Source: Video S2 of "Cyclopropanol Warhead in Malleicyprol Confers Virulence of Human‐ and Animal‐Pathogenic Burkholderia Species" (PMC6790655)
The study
The authors look for small molecules made by the bur/mal polyketide gene cluster of Burkholderia, using an overexpression strain of B. thailandensis, and test purified compounds on cell lines and on the nematode Caenorhabditis elegans.

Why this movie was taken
It belongs to the nematode toxicity assay. C. elegans N2 was treated with purified compound 4a (bis-malleicyprol, a dimeric cyclopropanol-substituted polyketide), at 50 µg/mL according to the text. A companion video shows worms given compound 1 (burkholderic acid, also called malleilactone). Single greyscale panel, bright on dark; no fluorescent marker is mentioned and the imaging mode is not stated in the main text. The printed clock runs from 00:00 to 01:17 over 78 frames; its units are not labelled, but it is probably minutes:seconds, about 1 s per frame. Time since the compound was added is not given. Scale bar 100 µm.

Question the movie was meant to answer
What are the state and behaviour of nematodes exposed to this compound over the recording?

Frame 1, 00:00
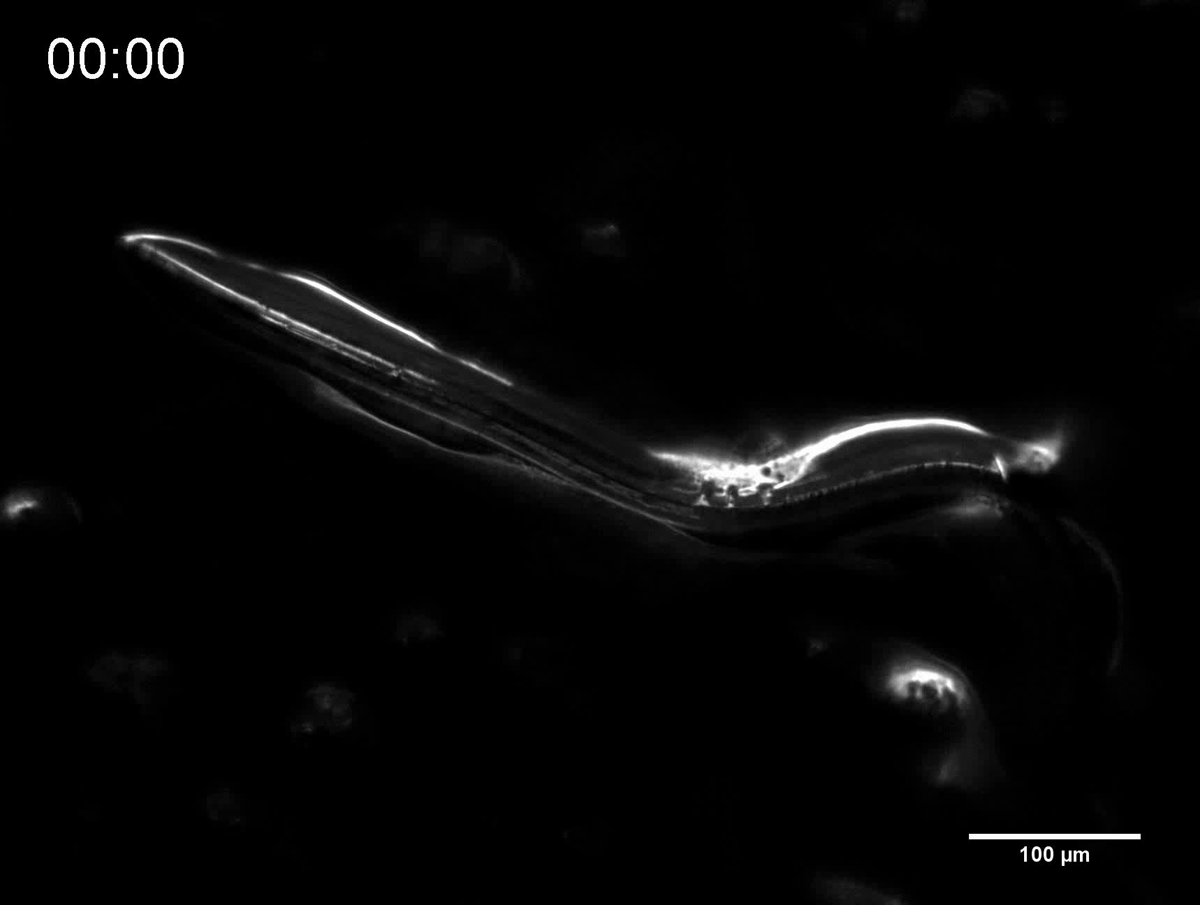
The system is a nematode, *C. elegans* N2, exposed to bis-malleicyprol. A flexible collagen cuticle over hypodermis encloses a pressurised body cavity, against which four quadrants of striated body-wall muscle pull. Cholinergic motor neurons excite muscle on one side while GABA neurons relax the other, sending bends along the body. In other work, healthy worms thrash about once or twice per second in liquid and make slower, shorter waves when crawling on a surface [PMC4277086]; the mount here is not stated. At about one frame per second either gait should appear as changed posture between frames, though pharyngeal pumping would be undersampled. The movie therefore asks whether nerve, muscle and body integrity still support movement.

Now the worm lies in a shallow S-bend with at least 550 µm of body in view and its tapered end intact. The fine longitudinal lines probably belong to normal body-wall architecture, since moving worms in the companion recording show similar ones. Two features look less ordinary. Behind the tapered end one flank outline bows away from the neighbouring body line in a lens up to about 16 µm deep, perhaps lifted cuticle or a body edge out of focus. A row of serrations is spaced about 4–5 µm apart, too wide for adult cuticle annuli at about 1 µm, so it may be folds or an internal structure. Around mid-body, a bright mass holds dark round spaces about 6–9 µm across, perhaps gut or hypodermal vesicles, far too small for eggs; vacuolated, damaged tissue is also possible. The contrast mechanism is unknown, so brightness cannot be read as injury. One posture cannot separate paralysis or death from a pause.

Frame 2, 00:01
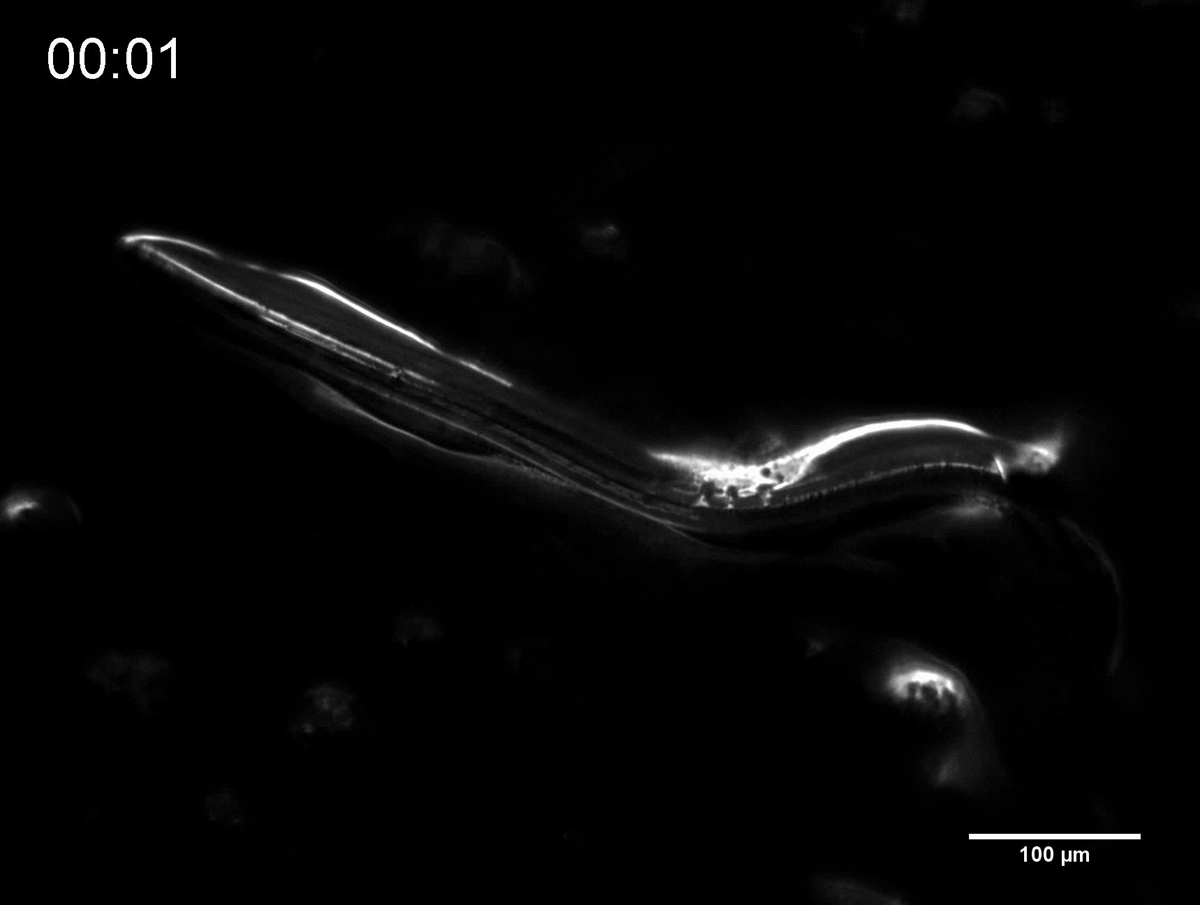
The worm generates no visible body bend over this step: the S-bend, the tapered end and the vesicle-like spaces at mid-body all keep their places, without even a small local twitch of the body wall. In a moving worm, alternating muscle contraction would normally shift the posture within a second, and it does so in the companion recording, where worms given burkholderic acid visibly change shape and position over the same one-second step. A movement returning to exactly the same phase could hide between two frames, but so close a match along the whole visible body makes that unlikely.

The stillness fits a loss of motor drive or of muscle contraction, but one second is also short enough for a quiescent pause or for physical restraint by the mount. A held bend does not show whether the muscles are relaxed or locked in contraction. The outline also holds, with no new bulge or leak, so the body wall is not visibly failing over this second. Any damage from the compound may predate the recording.

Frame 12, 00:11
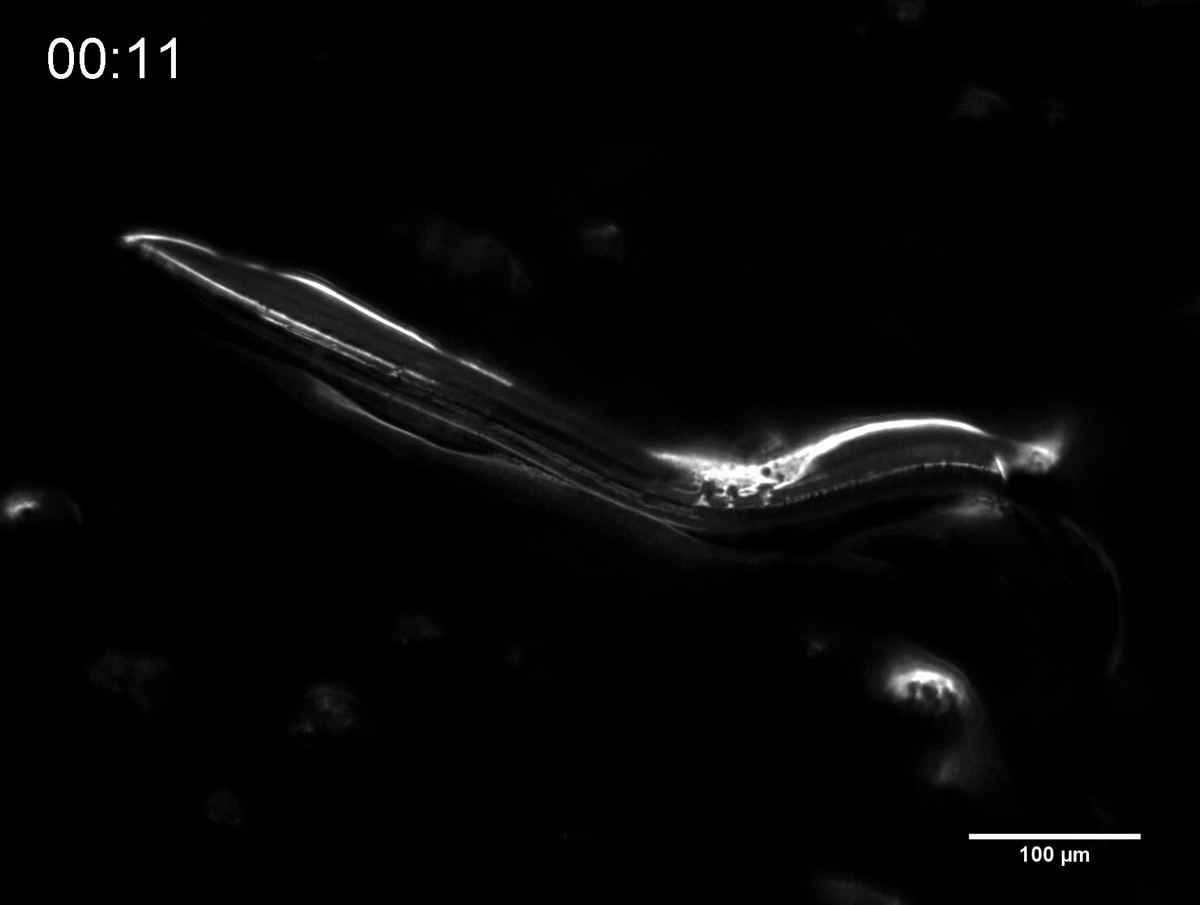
The worm stays motionless for ten seconds, long enough for a healthy animal to complete roughly ten to twenty body bends in liquid, or several slower crawling waves on a surface. The S-bend, tapered end and serrated line hold their places throughout, so a movement hidden by the one-second sampling is now very unlikely.

Motor output to the visible body wall is therefore probably absent, through failed neural drive, failed contraction or death. Physical restraint alone explains this less well, because a held but active worm would usually still twitch or shift its internal organs, and the vesicle-like spaces at mid-body do not slide or deform. A quiescent bout remains possible. Surrounding particles also stay put, so nothing visibly stirs the medium, though they may be fixed in the mount.

The outline neither collapses nor leaks, arguing against ongoing rupture. Slower rhythms remain untested: in other work, the defecation contraction recurs about every 50 seconds in feeding worms [PMC9374441].

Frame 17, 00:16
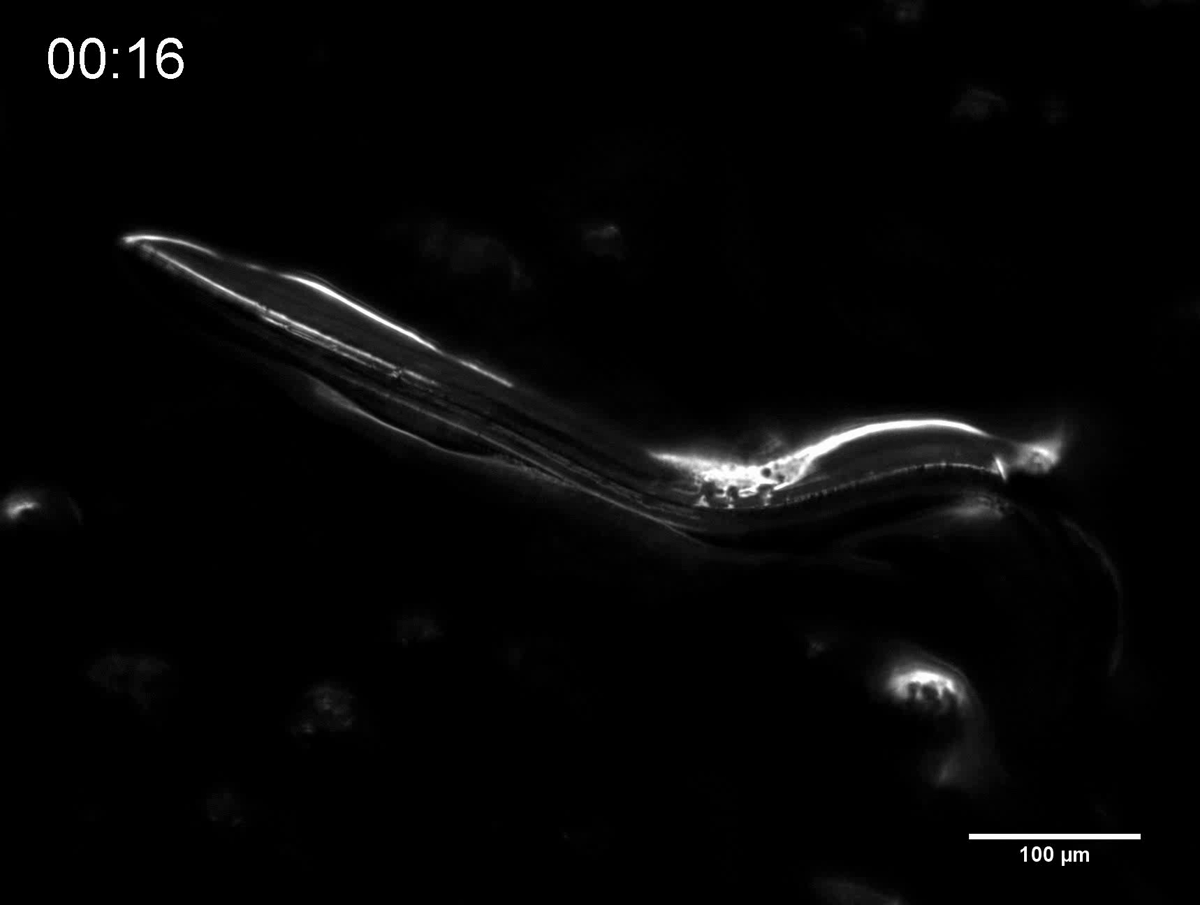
The worm stays motionless for another five seconds, bringing the still period to about sixteen. Neither the S-bend nor the tapered end shifts, and the vesicle-like spaces at mid-body keep their shape and spacing, so neither body-wall contraction nor movement of the internal contents is visible. This strengthens the case for lost motor output but still cannot separate paralysis from death or a long quiescent bout, and it is too short to test the defecation rhythm.

A faint curved edge continues beyond the in-focus bend, and the bright patch beside it holds dark round spaces like those at mid-body. The body may therefore curve on out of focus, in which case that patch is part of the worm rather than one of the surrounding particles. That region is also still, so if it belongs to the animal, the immobility extends further along the body. The visible outline neither swells nor leaks.

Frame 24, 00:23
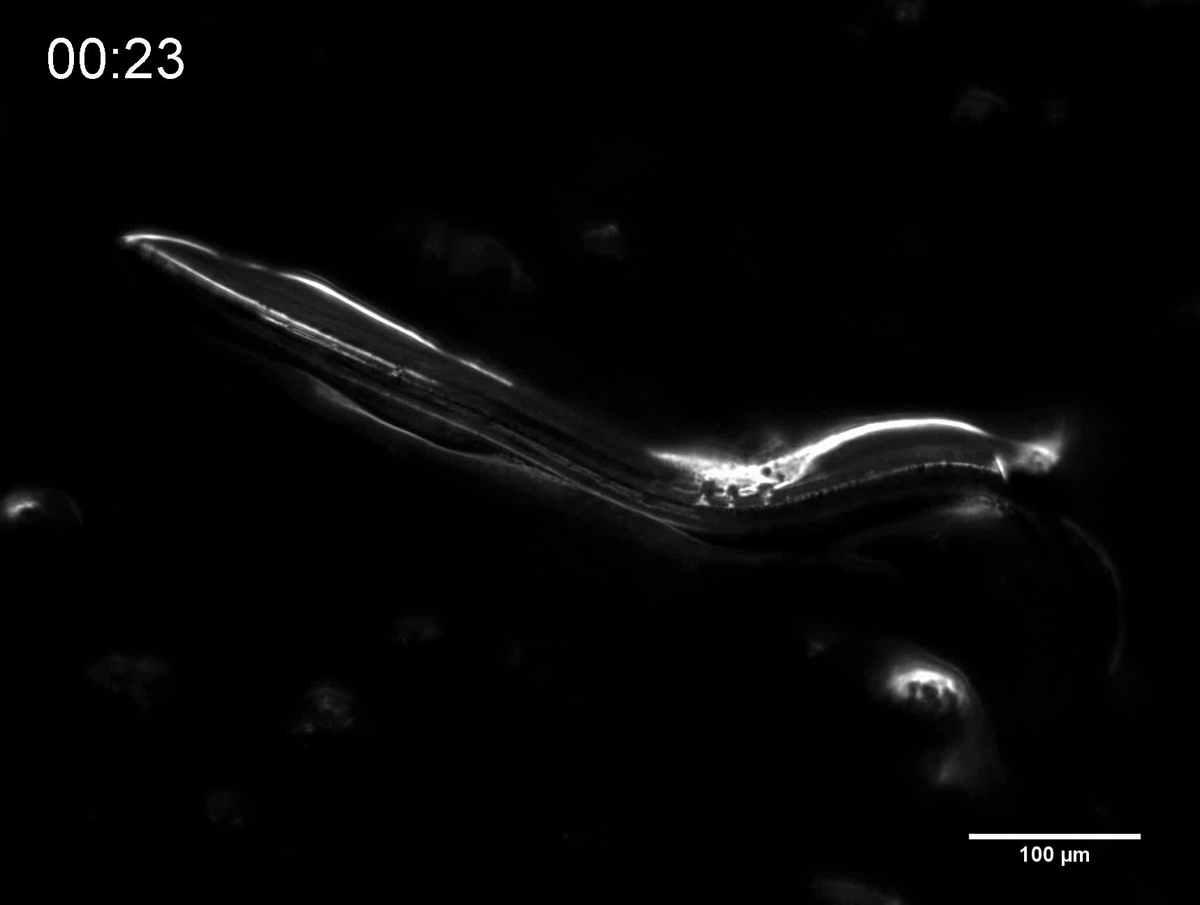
The worm still produces no movement, and the still period is now about 23 seconds. The S-bend and tapered end hold their positions at every step, and the vesicle-like spaces at mid-body neither slide nor change shape, so no brief contraction came and went unnoticed in the sampled frames.

The tapered end adds something if it is the head, which is not established: in other work, awake worms make frequent small side-to-side nose movements driven by head muscles, and none appear here. The loss of motor output would then include head muscles as well as the bends of the trunk. Quiescent worms can also lie this still, so paralysis, death and a long pause remain open, and the record is still too short to test the defecation rhythm. The outline does not visibly shrink or swell, giving no sign of a progressing contracture or loss of internal pressure.

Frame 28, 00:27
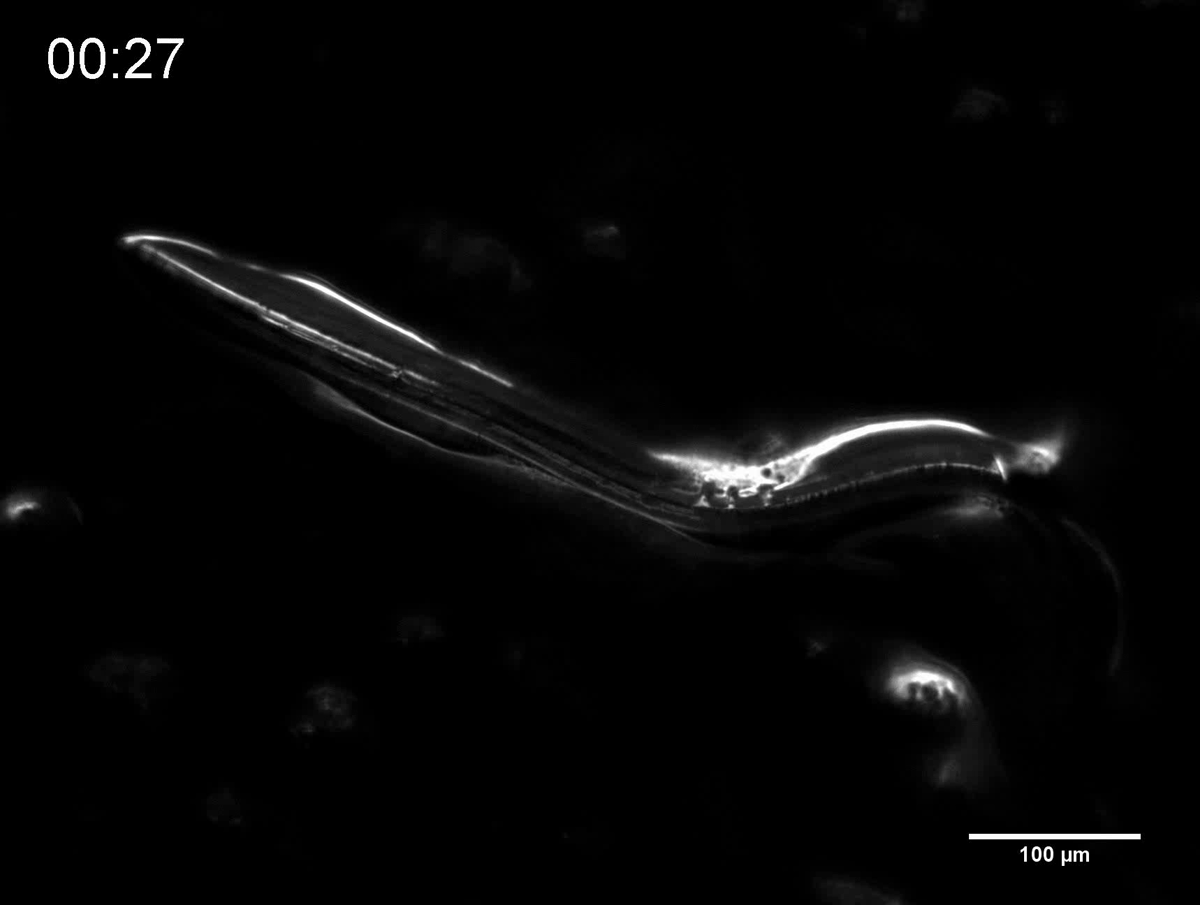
The worm stays motionless for another four seconds, bringing the still period to about 27. The S-bend, the tapered end and the vesicle-like spaces at mid-body hold their places, as does the out-of-focus patch that may be a further stretch of the body, so neither body-wall contraction nor displacement of the internal contents is visible.

The interval mainly lengthens the record and favours sustained loss of motor output over a brief pause, without separating paralysis from death or a longer quiescent bout. The dark round spaces neither enlarge nor merge, so if they are toxic vacuoles, which is only a guess, they are not visibly growing on this timescale and probably formed before the recording. The outline still shows no swelling or leak.

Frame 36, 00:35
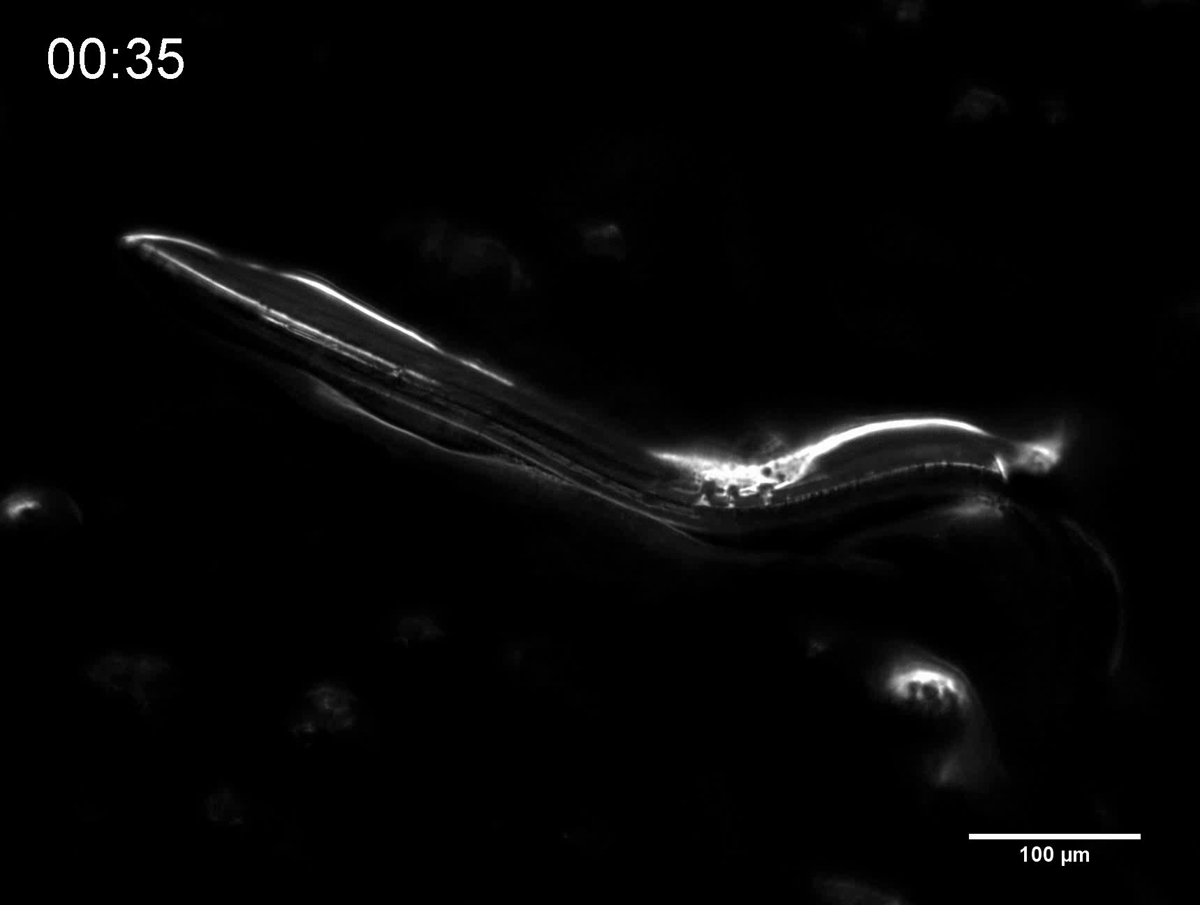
The worm makes no visible movement over these eight seconds, extending the still period to about 35. The S-bend and tapered end keep their places, and the vesicle-like spaces at mid-body neither slide nor deform, so sustained loss of motor output remains the likeliest reading. The record is still shorter than one usual defecation cycle.

The imaging light may matter here. In other work, awake worms escape from bright blue or ultraviolet light, which they sense through LITE-1 in sensory neurons. If this recording used such light, which is not stated, the lack of any response would weigh against simple rest and suggest a block somewhere between sensation and muscle. It would still not separate paralysis from death. The outline and the round spaces show no progressive swelling, shrinkage or leakage.

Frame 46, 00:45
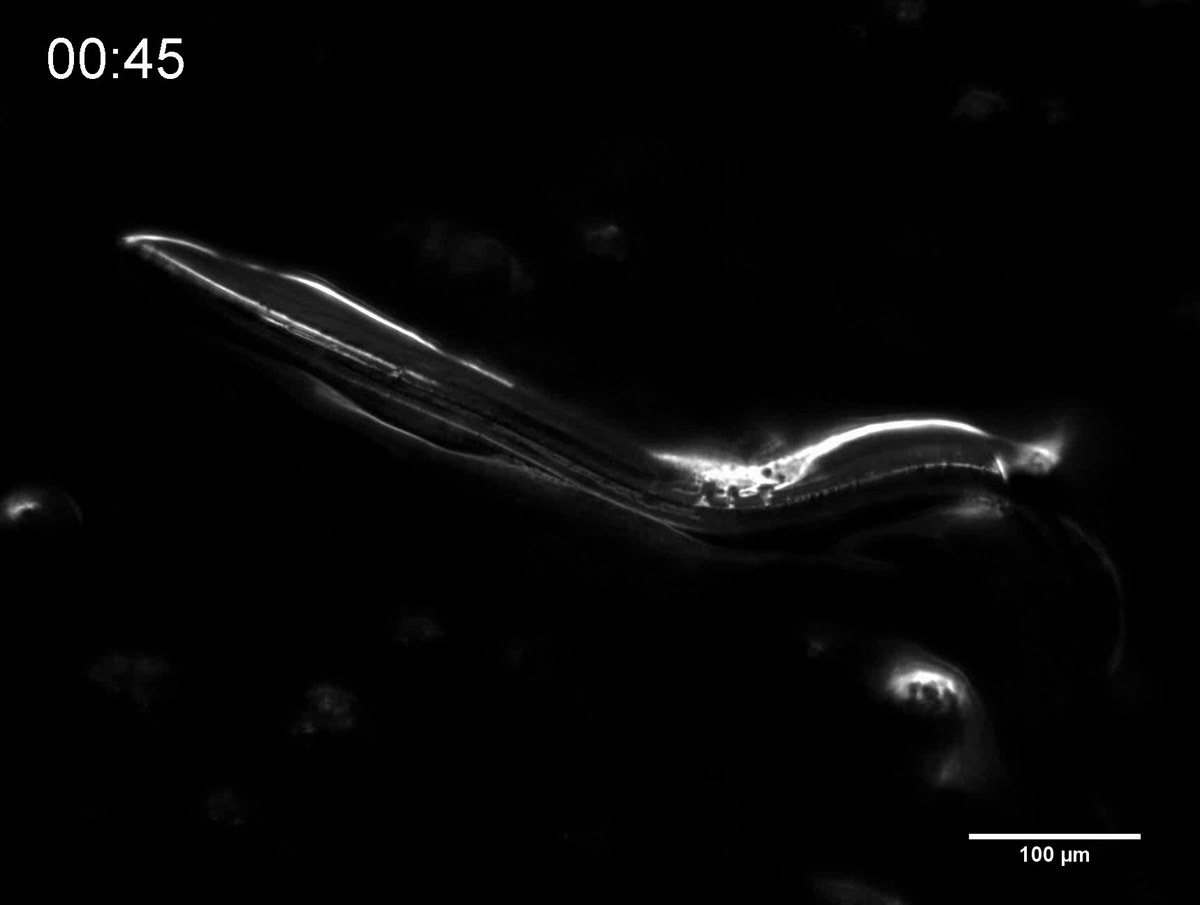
The worm remains motionless for another ten seconds, bringing the still period to about 45. The S-bend, the tapered end and the vesicle-like spaces at mid-body keep their places, with no passing twitch, so sustained loss of motor output remains the likeliest reading.

The record now reaches the lower edge of one usual defecation cycle, and no body contraction or shift of internal contents has appeared. In other work, this rhythm is timed by calcium oscillations in the intestine. Protons released from the gut trigger the first, posterior contraction directly in muscle, without motor neurons. A persistent absence could therefore point beyond nerve block to failure of gut or muscle, or to death. The evidence is still weak: the next contraction may not yet be due, worms away from food often suppress the cycle, and the posterior may not be in focus.

